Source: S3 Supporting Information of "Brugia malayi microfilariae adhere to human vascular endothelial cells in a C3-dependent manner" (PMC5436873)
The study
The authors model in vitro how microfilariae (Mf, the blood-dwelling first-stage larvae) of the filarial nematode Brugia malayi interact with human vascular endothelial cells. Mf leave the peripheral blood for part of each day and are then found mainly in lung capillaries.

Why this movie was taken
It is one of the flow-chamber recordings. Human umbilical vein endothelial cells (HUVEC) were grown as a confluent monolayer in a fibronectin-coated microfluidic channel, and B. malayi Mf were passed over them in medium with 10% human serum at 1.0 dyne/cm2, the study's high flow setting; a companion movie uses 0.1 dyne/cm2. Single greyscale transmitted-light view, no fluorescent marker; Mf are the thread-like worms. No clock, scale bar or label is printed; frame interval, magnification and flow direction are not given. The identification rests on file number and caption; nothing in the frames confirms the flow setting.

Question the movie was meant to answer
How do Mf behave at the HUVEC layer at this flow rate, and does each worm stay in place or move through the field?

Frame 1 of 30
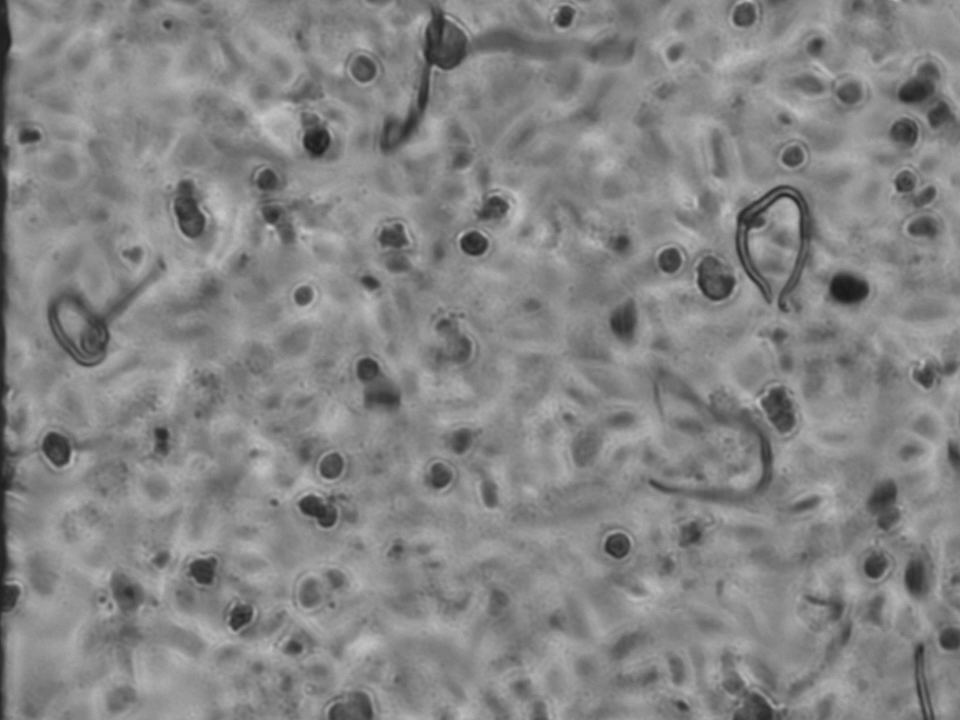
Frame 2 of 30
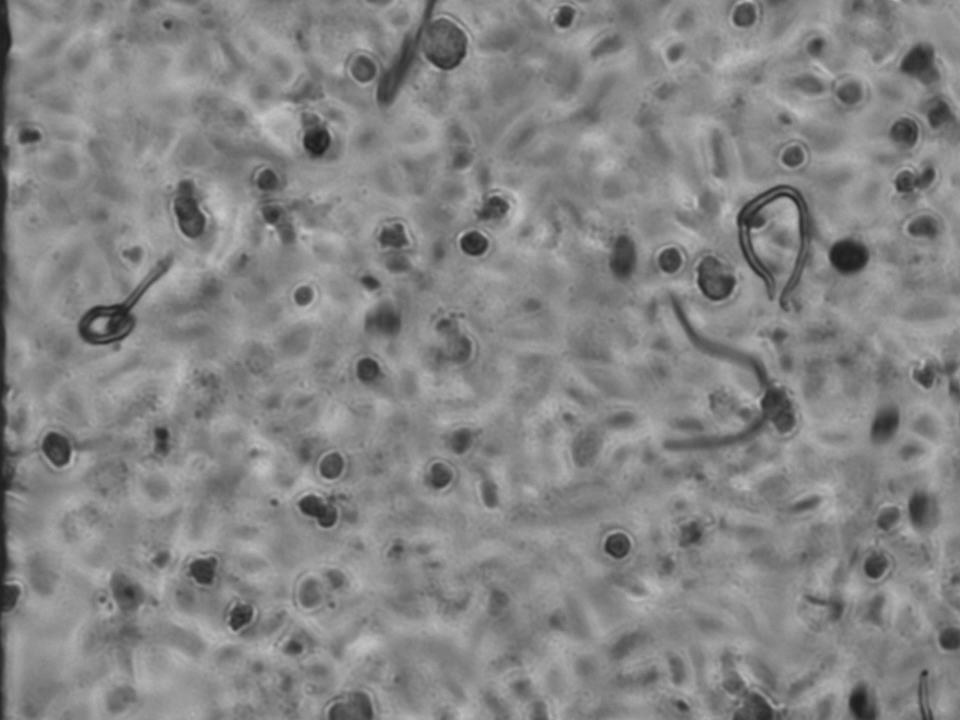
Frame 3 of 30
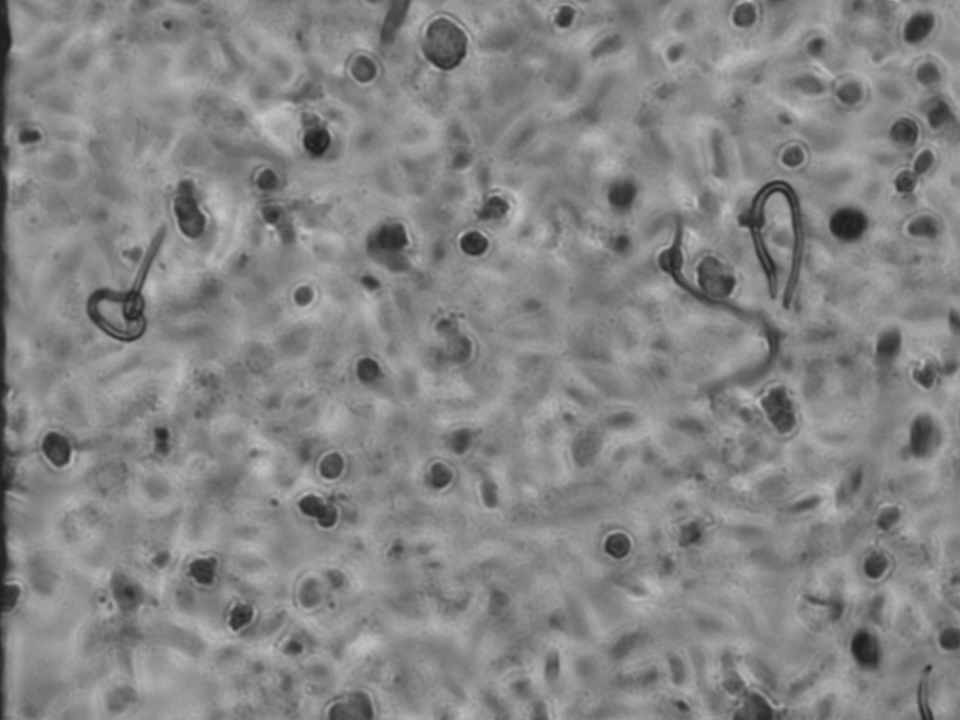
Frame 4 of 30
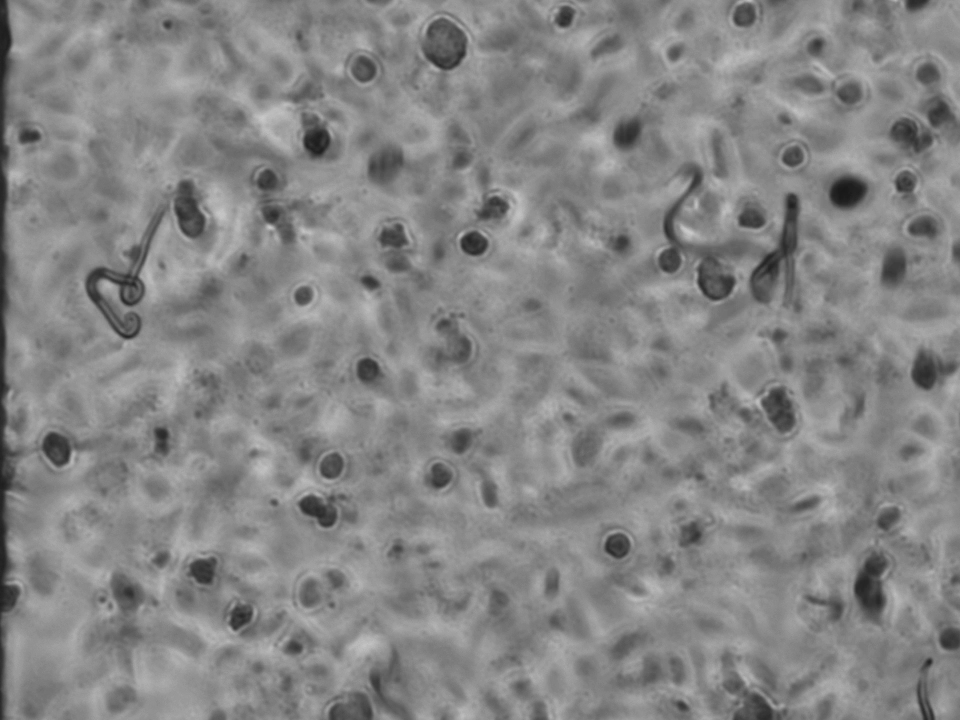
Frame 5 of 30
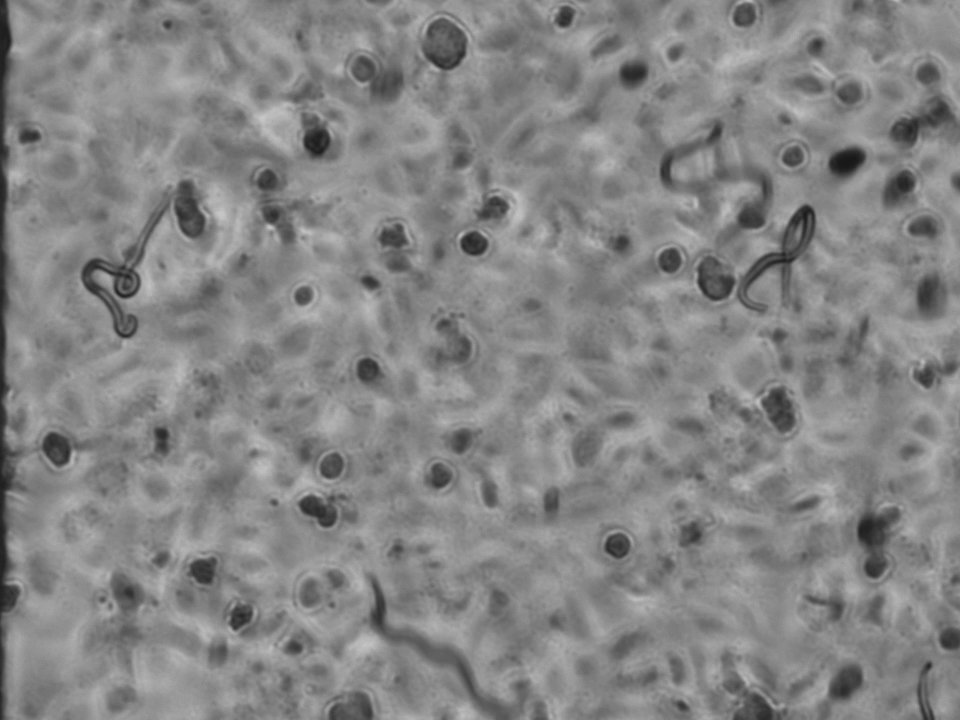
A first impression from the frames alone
The held worm may be restrained at both ends, not only at its thin end. A worm held only at its thin end should let its free blunt end stream downstream. Here the thick end stays within a few body widths of the thin end whenever both can be seen. Only the middle of the body is swept downstream, sideways or upstream (clear in frames 1-2, 8-10, 17-20 and 24-30). The thick end moved a little upstream in frames 11-12 and then came back. The coiled worm differs: one of its ends often extends freely downstream. One field may therefore show two modes: a two-ended hold with some slack, and a one-ended tether. Possible links for the thick end are a second adhesion site, loose sheath joining the two ends, or muscle repeatedly returning it to the hold. The confined ends are seen in the frames; the second restraint is inferred. This challenges the earlier single-end reading.

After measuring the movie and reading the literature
A worm under flow held by both ends
In flowing medium, one larval worm stays looped with both its tail and its blunt end kept beside one spot on the cell layer while a neighbour is held by only one end, and the authors' own caption for this movie already says worms adhere with one or both ends.

What cannot be tested comes first. Proof of a two-ended hold needs a paralysed worm, a labelled sheath or depth imaging; this file has none. The case rests on one worm, one of the two held in the movie.

The observation itself holds. The field does not drift and no frames repeat. I marked the looped worm's blunt tip in 26 of 30 frames. In 25 of 26 it lies within 20 pixels of the foot of the faint thread at the thin end, on a worm roughly 300-350 pixels long; a seeded automatic finder agrees to about 2 pixels. Its one-ended neighbour, active in the same flow, has its free end 90-180 pixels downstream in 25 of 25 marked frames. In frames 16-30 the segment beside the blunt tip turns through about 118 degrees while the tip barely moves, as at a hinge. A worm held only by its tail should not do this, so restraint at both ends is the better reading. Against it, frame 12 shows an apparent end 30 pixels away in an overlapped view, four frames were unmeasured, and the worm's muscles can push body upstream.

How the blunt end is held is unknown. I first found that the tip lies on a circle about the thread foot, suggesting one shared leash. Checking weakened this: I had left out frame 21, which does not fit; the early frames alone give another circle; and two unrelated clusters match the fit in 4.4% of simulations. The apparent faint link beats both blur controls in only 10 of 16 frames. Shared leash, joined sheath and two close contacts all remain open.

In the static movie S1 at least three worms have both tips at nearly fixed sites while the body sweeps. I recognised none in S4, the other high-flow movie, or S6, where worms are barely resolved; S2 is too crowded.

The finding is already in the source paper. The caption of this movie says worms 'adhere with one or both ends'; Fig 1 says the same for static culture, and Fig 2A shows a looped worm with both tips beside one cell. Adhesion needs the sheath (Fig 9) and complement C3, which shows bright spots at the ends (Fig 8), so holding at the ends is expected. What remains is only the tip measurement under flow. I found no other paper on two-ended holding under flow.

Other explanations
(1) Held at one end, with muscle returning the blunt end: the worm is active and pushes body upstream, and frame 12 could be a real excursion. Against: 25 of 26 frames confined versus 0 of 25 for the active one-held neighbour. One comparison worm only. Probability 0.09. (2) Two-ended hold by one shared leash or joined sheath versus (3) two close but separate contacts: not separable. The circle fit for a shared leash weakened on checking (see tried_and_rejected). About 0.25 for shared leash, 0.62 for other or unresolved two-ended holds. (4) Chance looping, projection, drift or splice: disfavoured by persistence, no drift and no repeats. Probability 0.04.

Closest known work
PMC5436873 (opened; source): states the same behaviour for this same movie and shows it in static SEM and S1. Left over: tip positions measured against a one-ended neighbour under flow. PMC3510151 (opened, keyword passages only): same worm-endothelium pairing; nothing on holding by ends in the passages returned. Other hits read as openings only; none describes two-ended holding under flow.

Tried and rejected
Shared-leash circle: leaving out frames 12 and 21, 24 hand-marked tips fit radius 12.4 px, residual SD 1.6, centred on the thread foot. Checks against it: frame 21 lies at 6.7 px and had been left out; with it the SD is 2.0, with all 26 it is 4.2-4.3; automatic tips give 2.0; frames 1-10 alone fit a different circle (centre 806,316; radius 39); two unrelated clusters give an SD as small in 4.4% of simulations, median 2.2. Faint link from blunt tip to foot: darker than the mirror strip in 16 of 16 frames, but darker than both blur-control strips in only 10 of 16: not accepted. Skeleton end points unreliable at loops and overlaps.

